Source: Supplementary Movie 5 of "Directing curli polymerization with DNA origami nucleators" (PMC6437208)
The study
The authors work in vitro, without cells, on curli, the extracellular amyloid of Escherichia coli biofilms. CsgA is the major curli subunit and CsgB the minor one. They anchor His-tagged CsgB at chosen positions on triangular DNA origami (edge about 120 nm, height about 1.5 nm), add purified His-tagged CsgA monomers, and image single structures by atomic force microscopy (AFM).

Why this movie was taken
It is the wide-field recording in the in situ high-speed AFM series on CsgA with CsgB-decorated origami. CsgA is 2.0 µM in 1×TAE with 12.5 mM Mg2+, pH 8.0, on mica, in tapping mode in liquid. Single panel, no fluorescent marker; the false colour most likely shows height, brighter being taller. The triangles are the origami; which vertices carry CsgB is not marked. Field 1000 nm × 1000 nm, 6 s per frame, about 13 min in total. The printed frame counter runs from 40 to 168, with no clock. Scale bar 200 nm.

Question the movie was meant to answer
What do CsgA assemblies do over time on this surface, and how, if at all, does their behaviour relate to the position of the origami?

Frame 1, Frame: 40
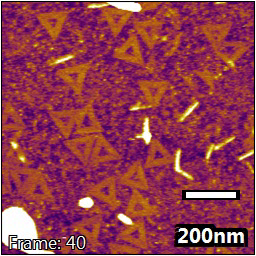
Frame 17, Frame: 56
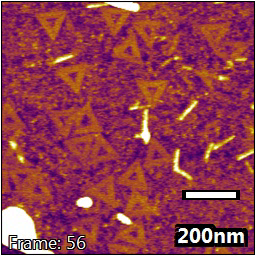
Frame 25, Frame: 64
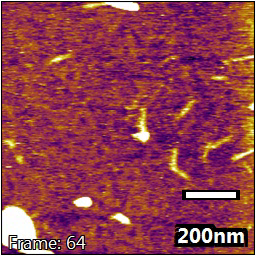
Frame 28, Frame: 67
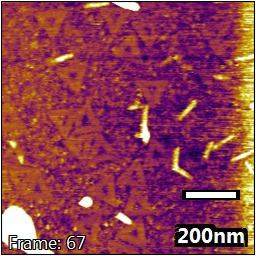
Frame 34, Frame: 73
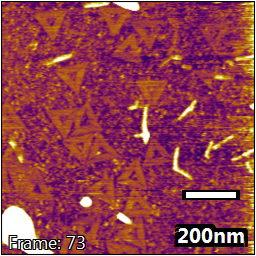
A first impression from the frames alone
Two CsgA rods appear at two corners of one triangle and lengthen slowly in place: the best candidate here for vertex-seeded fibrils. Seen: neither rod is evident at clock 40, and both are present at clock 43 at or close to two corners of the same triangle. Both stay to the end. The one on the deposit-bound fibril's side lengthens from roughly 30 to 50–60 nm. The other gains length and a kinked outer piece pointing away from the DNA. Inference: two near-simultaneous, persistent, outward-pointing rods on one triangle are harder to explain by chance than one contact, and fit CsgB seeding or capture of oligomers at decorated vertices. The earlier conclusion that departure from a vertex was not clearly seen may underrate this site. One site chosen afterward cannot prove it, and the triangle looks damaged.

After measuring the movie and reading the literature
Two rods appear near DNA corners, then touch
Two amyloid rods that look as if they sprout from two corners of one DNA triangle are first seen nearly ready-made and slightly apart from the DNA, in the same frame as a third rod far from any mapped corner, and then lengthen until they touch it.

What cannot be tested comes first. CsgB sites are not marked, no movie is labelled as an undecorated control, raw height is missing, and frames are 6 s apart. Cause is therefore inferred.

What is seen: two rods are absent in frames 1-3, present in frame 4, and stay to the end. They are about 29 and 35 nm long when first seen, above the 2-25 nm step range in the paper, and gain about 26 and 43 nm along their axes in the remaining 12.5 minutes. A third rod appears in the same frame, 84 nm from any mapped corner.

Both rods, 2 of 2, start with an apparent gap of 15-20 nm to the DNA and close it. The left rod gains about 20 nm at its DNA-facing end and 6 nm at the other; the right gains about 18 nm toward the DNA and 25 nm away, plus the kink. In the paper's terms the left rod resembles arrival. The triangle is a fragment with sides near 84, 52 and 106 nm against 124 nm for intact ones, so its right corner may be a break.

Several measurements go against landing. A dot sits at the right corner in frames 1-3, and a weak bump remains between that rod and the DNA afterward, so a precursor there is possible. Much of the right rod's inward gain falls around noisy frames. Median end-to-vertex distance is 28 nm against 45 nm expected (P = 0.047), which leans toward vertex preference. The clustering of 3 of 12 rods in one frame (P = 0.013) was tested after the fact on hand-picked rods; other reasonable choices give about 0.02-0.05 by my arithmetic.

Against vertex preference, only 2 of 12 rods lie within 16 nm and 4 of 12 within 24 nm of a vertex, no more than chance (P = 0.39 and 0.28), and rods at two corners of one triangle arise in 10% of randomisations.

Movie 2, the one independent field with rods, shows rods at or near three corners of a triangle, two of them 23-28 nm when first measured; their gaps were not measured. Movies 3 and 4 appear to be crops of this movie.

The paper already describes departure and arrival, and its authors concede in review that bumping cannot be excluded. Arrival of short rods followed by growth into contact is the best reading at this one site, about 0.65. Seeding at both corners is not supported; a precursor at the right corner alone remains open.

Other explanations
1. CsgB-seeded departure at both corners. For: two corners, persistence. Against: 2 of 2 gaps at first sight, left rod grows mainly toward the DNA and shows no precursor at its own place, third rod with no vertex. About 0.05.
2. Seeding or precursor at the right corner only. For: dot in frames 1-3, residual bump between rod and DNA, some outward growth. Against: the rod appears at full length beyond the dot; that corner may be a break. About 0.12.
3. Capture of drifting rods near decorated vertices (the paper's trap role). For: median end-to-vertex distance 28 against 45 nm (P = 0.047). Against: 2 of 12 rods within 16 nm and 4 of 12 within 24 nm are not above chance (P = 0.39, 0.28); two corners of one triangle within 24 nm in 10% of randomisations. About 0.13.
4. Artefact (drift, display, double tip). Against: rods persist through frames 4-129 after registration. Tip-delivered material remains a possible source of real rods. Pure artefact about 0.05.

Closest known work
PMC6437208 (opened, passages; source): nearest. Same: rods at origami vertices, arrival and departure, both-end growth. Different: this site is not singled out in what I read. Left as new: only this one site, with a starting gap and a third simultaneous rod. PMC12912973 (opened, passages; RolA hydrophobin HS-AFM): both-end, stop-and-go elongation of preexisting and de novo rods; no origami or nucleator in the passages read; it describes CsgA elongation as highly polarised, which sits uneasily with the two-ended growth of the right rod here. PMC2951901 and PMC12203585: search results only, not opened. Sleutel et al. 2017 on CsgA was not found in the search and not read.

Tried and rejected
A first event detector returned nothing and was replaced by one that finds the visible rods, from which 12 rods were hand-picked. Early registration scripts failed. Vertices were placed by eye on a median image, some approximate; P values are rough, post hoc and uncorrected. Gray level was not converted to height. Local motion of the DNA fragment was not tracked separately from whole-field drift.

